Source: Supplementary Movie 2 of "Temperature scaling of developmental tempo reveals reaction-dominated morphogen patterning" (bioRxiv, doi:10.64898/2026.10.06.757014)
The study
The authors raise medaka (Oryzias latipes) embryos at several temperatures and measure developmental speed, and the clearance, diffusion and distribution of the signalling proteins Nodal and Lefty, to ask how germ-layer patterning copes with changes in developmental tempo. They use zebrafish as a comparison species.

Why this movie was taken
It is a side-by-side reference recording of the two species. It is brightfield (transmitted light, greyscale), with no fluorescent marker, and no genotype or treatment is stated. Layout is two by two: left column, two zebrafish embryos; right column, two medaka embryos. The printed clock gives elapsed recording time in hours:minutes, from 00:00 to 23:56, over 360 frames (about 4 min per frame, worked out from the clock). Scale bar 500 µm. The recording temperature and the exact embryonic stage at the start are not stated for this movie.

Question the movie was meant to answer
How does development over the same 24 h compare between zebrafish and medaka embryos?

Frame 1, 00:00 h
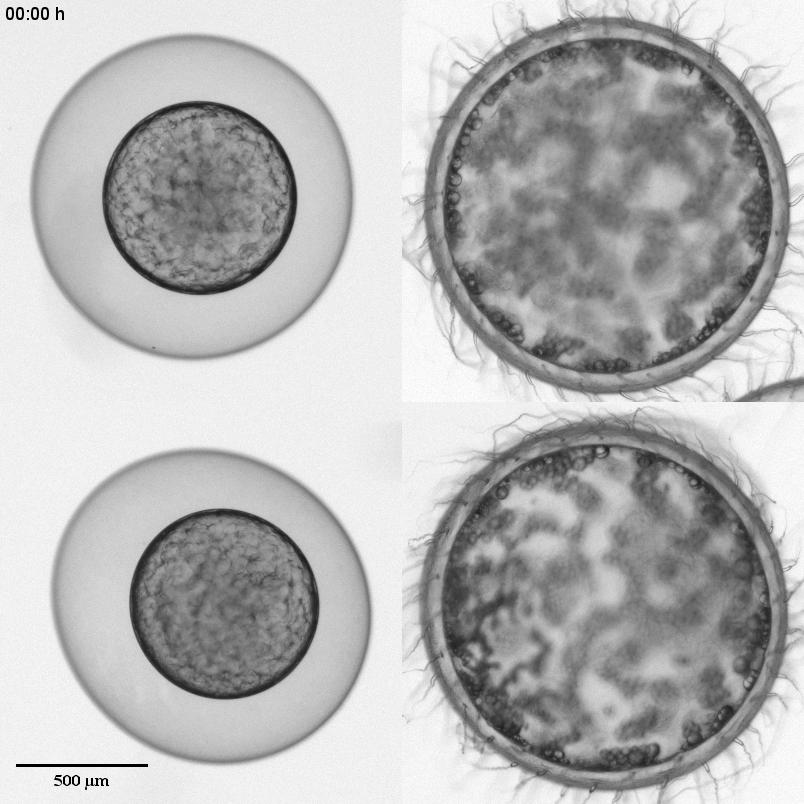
Two fish eggs built on the same plan are about to be timed against each other. In both species a disc of cells at the animal pole divides on top of one large yolk cell, spreads over it by epiboly, and forms the germ layers at its margin. From other work, Nodal made at that margin induces mesendoderm, while its inhibitor Lefty limits Nodal's range. No marker reports either protein here, so the recording can compare only the tempo and form of development.

Each zebrafish embryo (left) is a sphere about 0.7 mm across, in a wide fluid-filled perivitelline space under a smooth chorion. Neither shows a cell cap or body axis. A coarse, grainy network covers the whole sphere, as expected when cytoplasm is still spread through the yolk, so these are probably recently fertilised eggs seen along the animal-vegetal axis.

Each medaka embryo (right) is larger, about 1.2 mm, and nearly fills a tough chorion bearing the filaments that attach eggs to the mother or to plants. Oil droplets are clustered around the egg's periphery and, out of focus, across its face. In medaka these droplets merge and gather at the vegetal pole as development proceeds, so their wide scatter suggests an early stage. No blastodisc or axis is distinguishable, so the two species' starting stages may not match.

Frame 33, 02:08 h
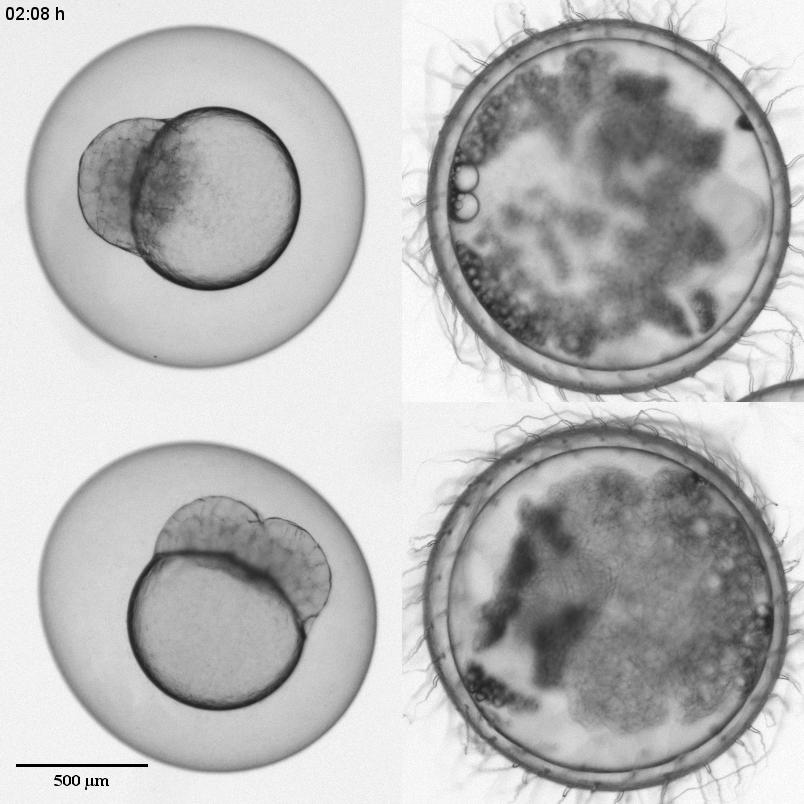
The zebrafish embryos are running their rapid, maternally driven cleavages, while the medaka are still visibly sorting egg contents. In the clearer zebrafish, cytoplasm had gathered into a cap by 00:20, with streaks in the yolk that probably mark streaming toward the animal pole. The cap showed two lobes by 00:36, four by 01:04, and is now a tall mound of many smaller cells, still cleft in two. The yolk has cleared as cytoplasm left it. The other embryo rolled between 01:40 and 01:52, bringing its cell mound into profile. Both therefore began around the one-cell stage.

In medaka, oil droplets aggregate and coalesce, leaving clear areas. Two large droplets now sit at one edge of the upper egg, roughly opposite a faint pale dome that may be its blastodisc. This fits ooplasmic segregation, which in medaka depends on microtubules. I cannot count medaka cleavages, so no tempo ratio is possible yet. Zygotic Nodal signalling is probably still ahead.

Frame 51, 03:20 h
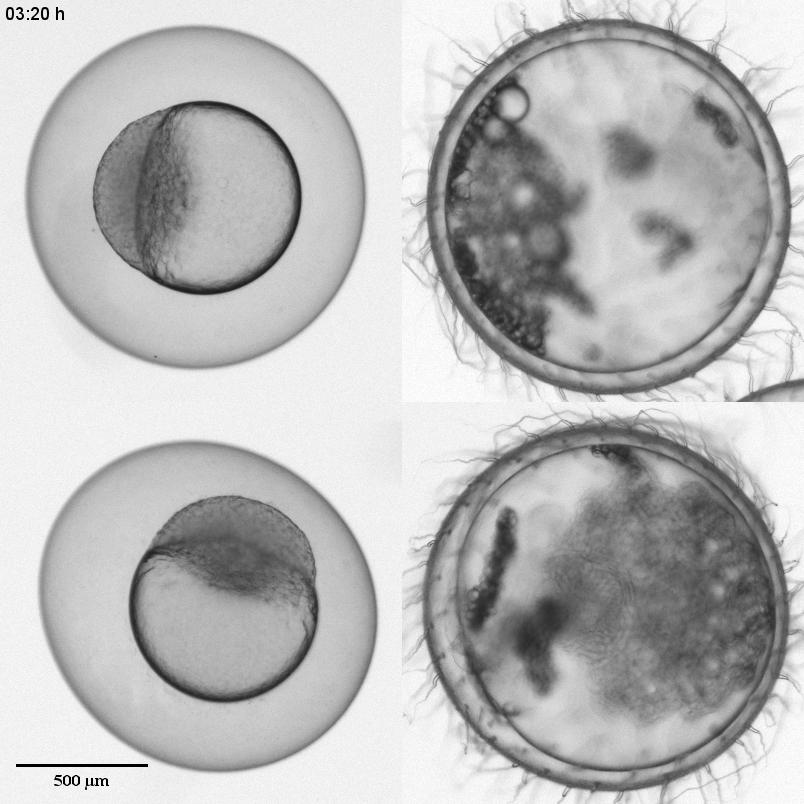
The zebrafish embryos have gone from cleavage to blastula, while medaka are still clearing oil from what is probably the animal side. Zebrafish blastomeres keep dividing without growing, so the cap becomes fine-grained. Its cleft smooths out by about 02:32 in the lower embryo, and the cap then sits lower and rounder. The grainy band where cap meets yolk probably combines marginal cells seen obliquely with yolk cytoplasm, perhaps including the forming yolk syncytial layer. This resembles high-to-sphere stages; in other work that is when zygotic transcription, including Nodal genes, begins. Epiboly is not yet clear.

In the upper medaka, droplets withdraw from the pale dome, fastest after 02:44, leaving a few clumps behind. Larger droplets appear in the gathered mass, consistent with coalescence, though egg rotation may exaggerate the shift. The dome's curved outline sharpens around 02:32–02:44, then fades, supporting a blastodisc without resolving cleavages. The lower egg's oil stays broadly spread, with clumps creeping along its periphery, so segregation differs even between siblings or is viewed differently.

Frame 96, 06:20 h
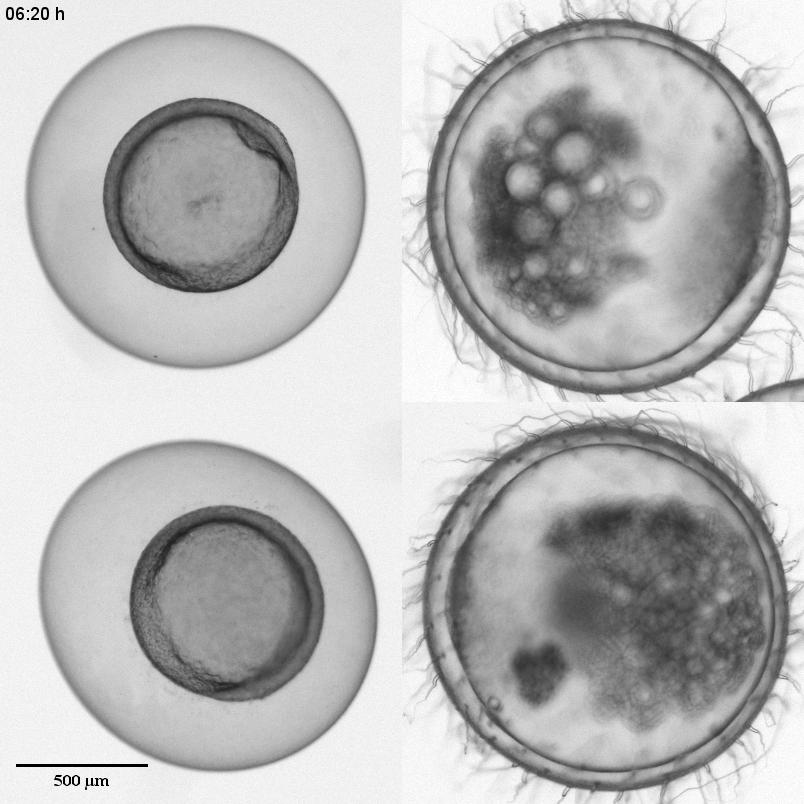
The zebrafish embryos have probably gone from blastula to early gastrula, while medaka blastoderms are still compact caps. In zebrafish, the mound flattens into a sphere by 03:52, then the embryos turn to near animal-pole views. From 05:20 a band of cells rings the yolk, as expected if epiboly has carried the blastoderm to about the equator; this view hides the exact margin. By 05:52 the upper embryo's ring thickens inward on one side, more sharply by 06:20. This is probably the embryonic shield, the dorsal organizer, formed by internalization and convergence; the sibling's thickening is less definite. Such mesendoderm needs Nodal signalling in other work.

In the upper medaka, a cellular lens appears in profile opposite the oil by 03:52, confirming the blastodisc, then tilts out of focus. Oil clumps stranded near it travel back to the vegetal mass, mostly joining by 05:20. The lower egg's peripheral clumps follow more slowly, and one remains separate. Neither medaka shows epiboly or an axis, so zebrafish are clearly ahead.

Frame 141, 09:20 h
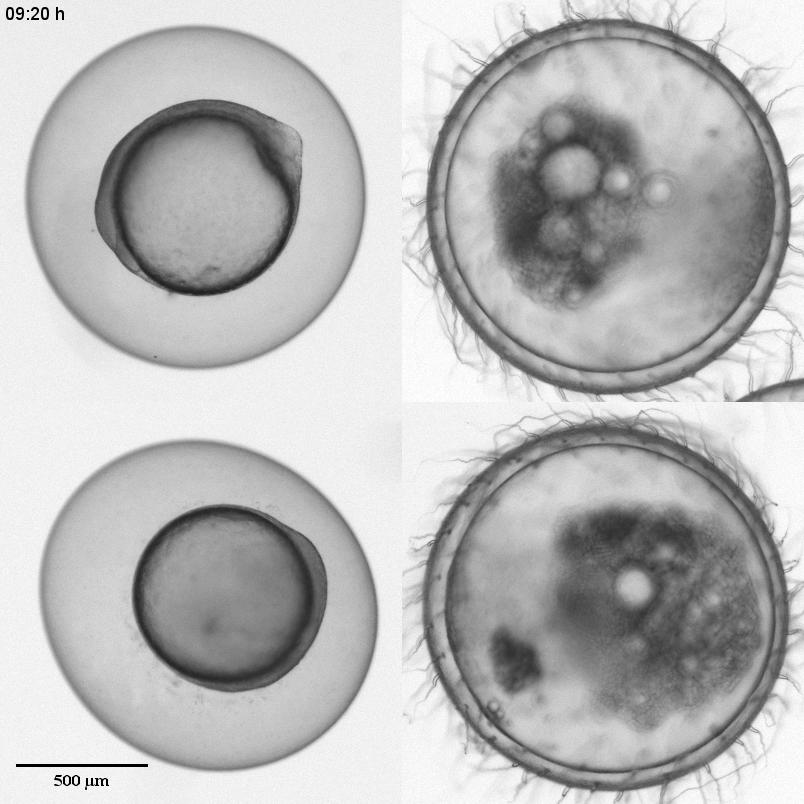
The zebrafish embryos have gone from shield formation to laying down a body axis, while the upper medaka's blastoderm is only beginning to flatten. In zebrafish the lower sibling's local thickening sharpens by 06:48, strengthening its reading as a shield. The ring then narrows, and by 09:20 tissue is concentrated in a crescent along one side; the upper embryo shows a longer arc with a blunt peak. This fits convergence and extension drawing cells dorsally and lengthening the axis, near the end of epiboly. Rolling into profile probably explains the abrupt change around 08:20–08:48. I cannot see yolk closure or tell head from tailbud securely.

In the upper medaka the compact cap becomes a broader, paler sheet, probably late-blastula flattening, though tilt could contribute. Its oil pattern holds until 08:48, then neighbouring droplets fuse into one larger drop by 09:20: coalescence is stepwise. The lower egg shows one large drop by 07:20, while its stray clump stays separate. Neither medaka shows a clear axis, so the developmental gap is widening.

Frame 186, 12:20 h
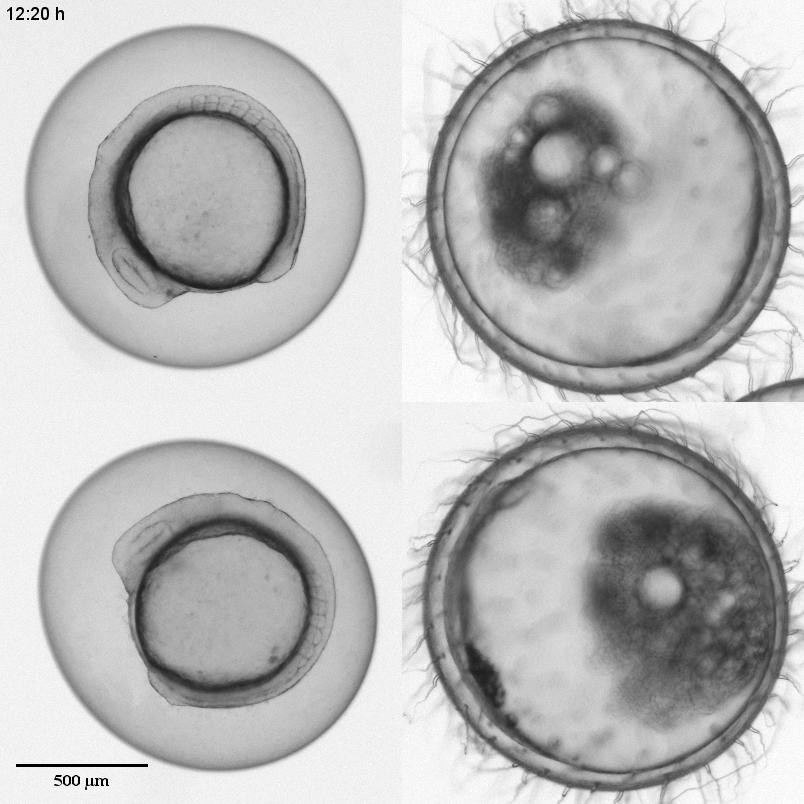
The zebrafish embryos have finished gastrulation and begun segmenting their trunks, while the medaka are only now starting epiboly. In the upper zebrafish, block-like somites are clear by 11:20 and number roughly eight by 12:20; the sibling's become legible slightly later. In other work, a clock of oscillating gene expression in the presomitic mesoderm paces this budding. The axis lengthens around the yolk as both ends advance toward each other, so rolling alone cannot explain it. The head now carries an oval optic primordium, and the opposite swelling is the tailbud, so the blunt peak at 09:20 was the tailbud.

Both medaka blastoderms come into profile as low crescents hugging the yolk opposite the oil. Each spans about 95° of the egg's outline at 10:56 and about 130° by 12:20, tapering to thin edges. In the upper egg both edges advance, away from each other, while the oil pattern stays put, so this is spreading and not rotation; the lower egg does begin a slow turn. No shield or axis is visible. Zebrafish germ layers are largely laid down, while medaka are probably only approaching or entering their Nodal-patterning window.

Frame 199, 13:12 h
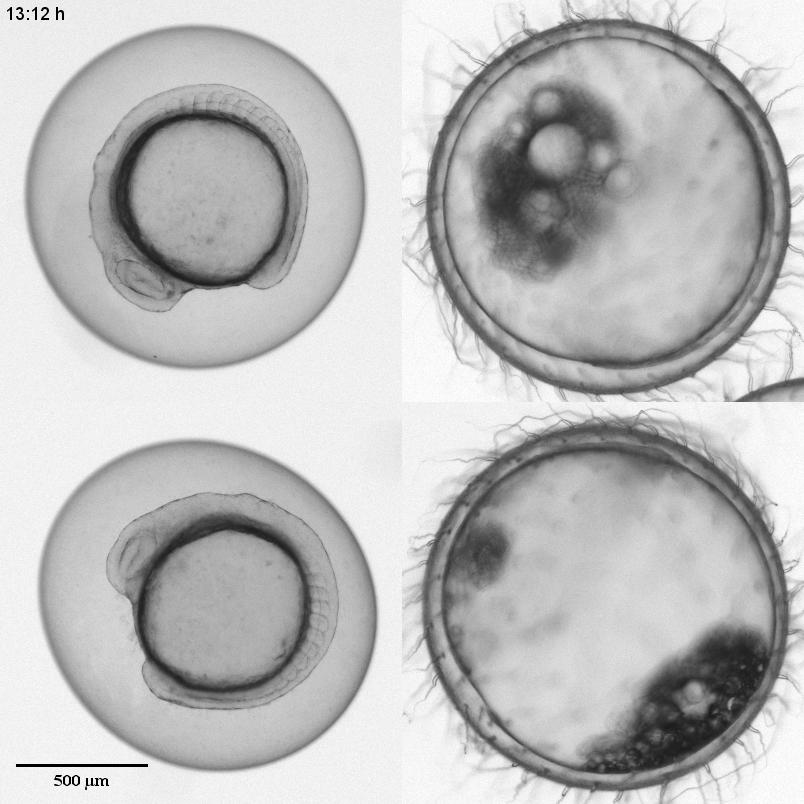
The zebrafish embryos keep budding somites from the presomitic mesoderm and shaping the head, while the upper medaka spreads its blastoderm and the lower one turns inside its shell. In both zebrafish the somite row extends tailward by a few blocks, to roughly ten, though the newest are hard to count. The optic primordia become fuller and sharper, with a slit inside the upper one, as expected of an optic vesicle. The tailbud's edge rounds and begins to stand off the yolk, probably as continued posterior growth prepares tail outgrowth.

In the upper medaka the crescent thins as it lengthens, from about 130° to 147° of the outline, while the oil barely moves; that is epiboly. From about 13:05 the surface over its blastoderm also begins to ripple, with low humps that change shape from one frame to the next. These are probably the first contractions of the surface layer.

In the lower medaka, vegetal oil, stray clump and blastoderm crescent all travel about 55° the same way around the egg, slowly until about 12:36 and then faster, while the chorion's filaments hold still. The yolk cell is therefore rolling, so the clump's travel is not segregation. Its crescent also spans about 150°, matching the sibling. Neither medaka shows an axis.

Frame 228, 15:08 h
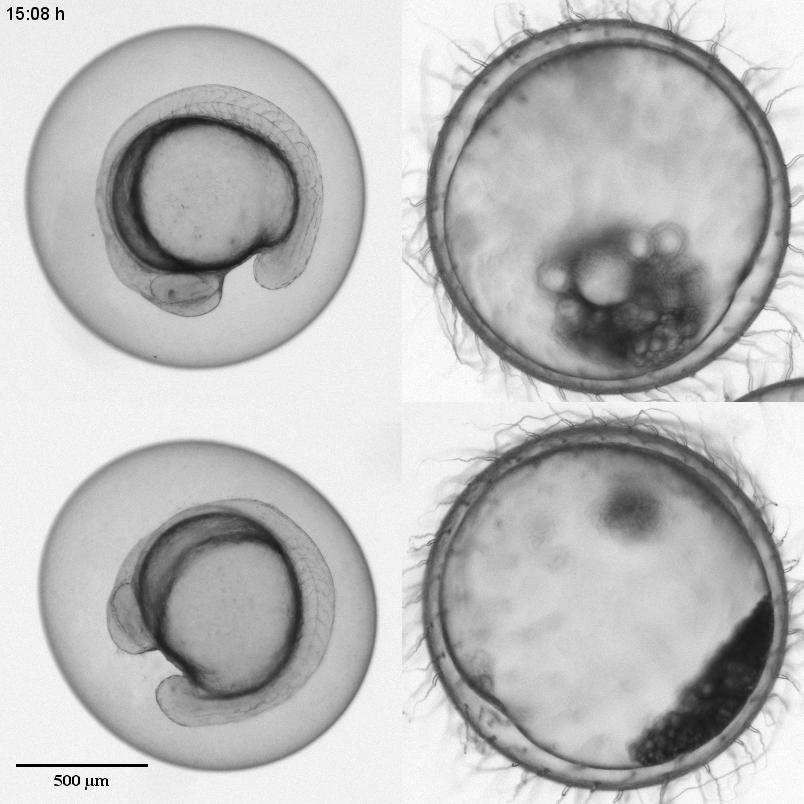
The zebrafish embryos have moved from laying down the trunk to building a tail, while the medaka blastoderms reach about the egg's equator. In both zebrafish the tailbud lifts off the yolk and by 15:08 hooks forward as a free, rounded tip. Continued supply of posterior mesoderm and axis extension probably drive this. The yolk beneath loses its roundness and indents beside the tail, perhaps the start of the yolk extension. Somites extend tailward and older ones bend from blocks into chevrons, as when muscle precursors elongate and rearrange. A slight roll broadens the shaded tissue over the yolk.

In the upper medaka the thick blastoderm spans about 160° of the outline at 13:52 and 175–185° by 14:50–15:08. A notch marks each of its edges, where thick tissue meets bare yolk. This is roughly half-epiboly, a state the zebrafish reached near 05:20.

The lower medaka rolls quickly until about 13:52, pauses until 14:28, then turns back another way. The upper egg holds still until then, before its oil swings around, and its two notches swing with it. Both chorions stay put. Reversal makes simple settling by buoyant oil less likely, leaving surface contractions plausible. Neither medaka shows an axis.

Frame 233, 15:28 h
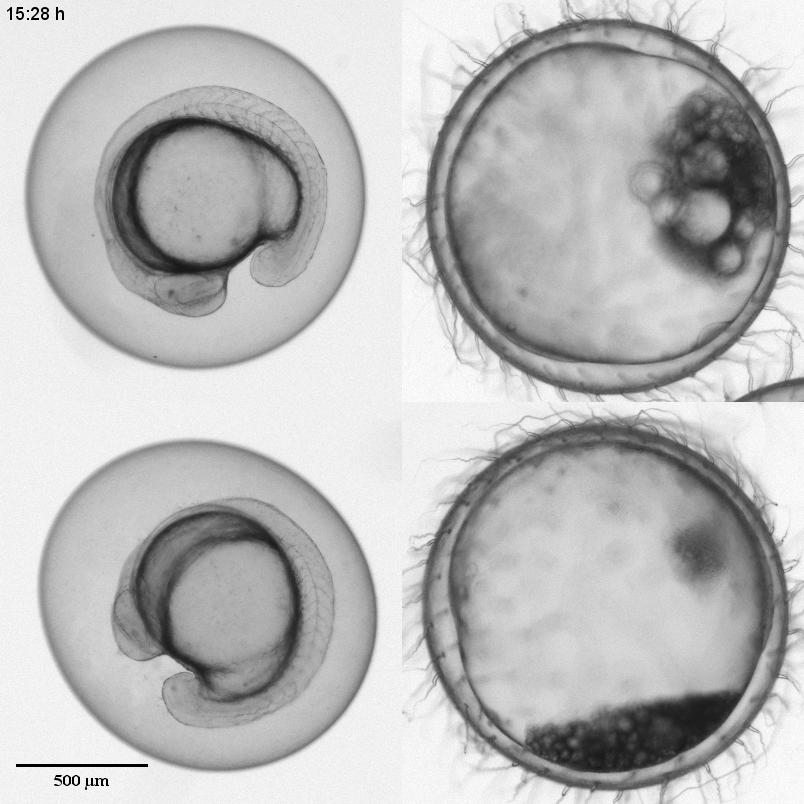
The medaka eggs are probably being turned by contraction of their own surface. In the upper egg the oil mass sweeps about a quarter turn in 20 minutes. Two notches in the egg outline, on opposite sides of the egg, travel the same way at nearly the same speed. Thick tissue lies between them on the side away from the oil and bare yolk on the oil side, so they are the blastoderm's edges in profile, carried round with the egg, and not themselves travelling waves. The blastoderm between them spans about 190°, just past the equator. In other work, medaka embryos show rhythmic, calcium-linked contraction waves in the surface layer from about this stage. The lower egg's oil and stray clump turn together in the opposite sense, further evidence against simple oil settling. A low bump rides round the upper egg on bare yolk between oil and notch, so it is probably a stray droplet. No axis is clear.

In both zebrafish, the yolk's indentation near the tail deepens into a crease, supporting the start of the yolk extension. The tail tips stand slightly freer, but I cannot count a new somite.

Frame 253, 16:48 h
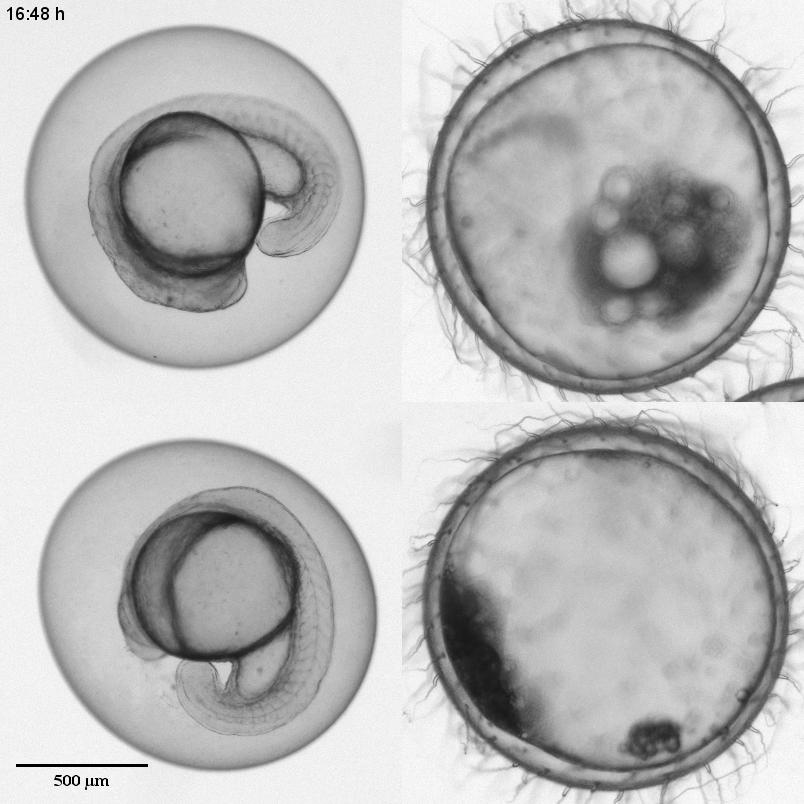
Both medaka yolk cells reverse their spin around 15:52–16:00, and the lower one then turns through about 310° by 16:48. It finishes its earlier turn by about 15:44 and hangs still; by 16:08 oil and stray clump are both going the other way, keeping a similar separation. Such a shared circuit implies the whole egg is turning, not oil migrating. Two notches flanking the oil go round with it, and the blastoderm between them covers about 215° of the outline, so epiboly has passed the equator. A third dent appears within the blastoderm from 16:08, changing depth and position between frames, which suits a surface contraction. Shifting contraction probably drives the rotation, though no calcium or cortical marker tests this.

The upper medaka turns more slowly, about 60° back the other way, bringing its oil toward face-on view. A blurred arc opposite the oil at 16:48 could be blastoderm margin, an early shield or a surface fold. No axis is clear.

In both zebrafish, the crease becomes a true waist between yolk ball and narrow yolk extension, confirming the earlier reading. The tails lengthen and curl freely as posterior growth continues; the upper embryo also rolls.

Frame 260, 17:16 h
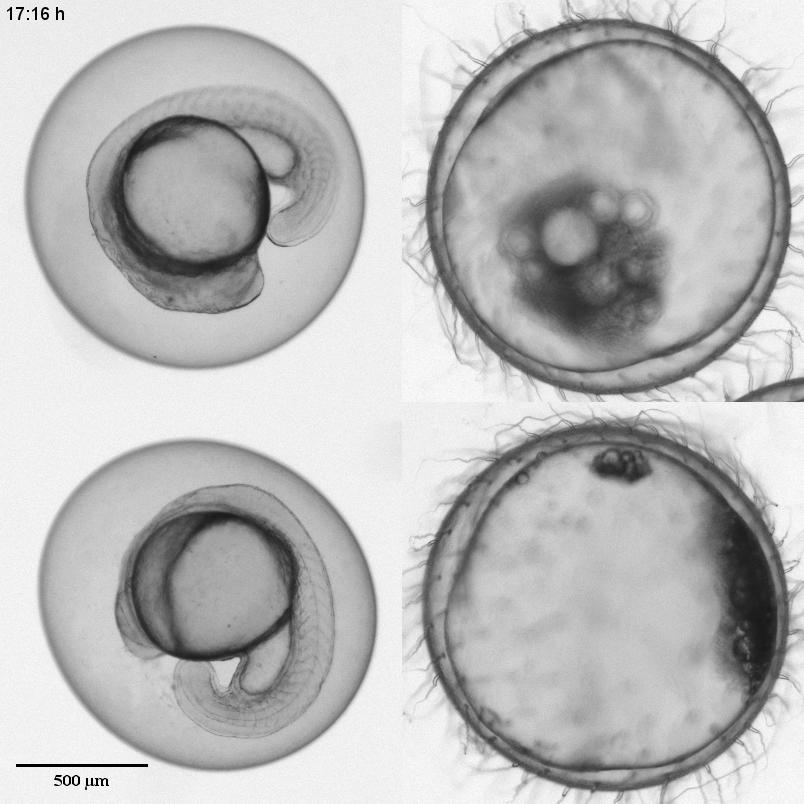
Surface contractions are probably still turning both medaka eggs, and in opposite senses. The lower egg keeps the direction it took up around 16:08, turning about 160° in 28 minutes and slowing slightly near the end. Its oil and stray clump keep nearly the same separation, so again the whole egg rolls inside a still chorion. The two notches at the blastoderm's edges, one on each side of the oil, travel with it, and the bare yolk between them has narrowed to roughly 120–125°. A further flattening lies ahead of the clump at 16:56, around or just behind it by 17:04, and far ahead on the other side at 17:12. That is not fixed to the egg, which fits contraction, although four-minute sampling cannot tell one travelling wave from several separate ones.

The upper egg spins its droplet pattern through roughly 80°, nearly face-on. The blurred arc seems to travel round with it as a fainter streak, which favours attached tissue, such as blastoderm margin or shield, over a passing fold. It still cannot be called an axis.

In zebrafish, the lower embryo's tail curls slightly farther from the yolk, as posterior growth continues. The upper embryo rolls, so its shorter-looking tail is not regression.

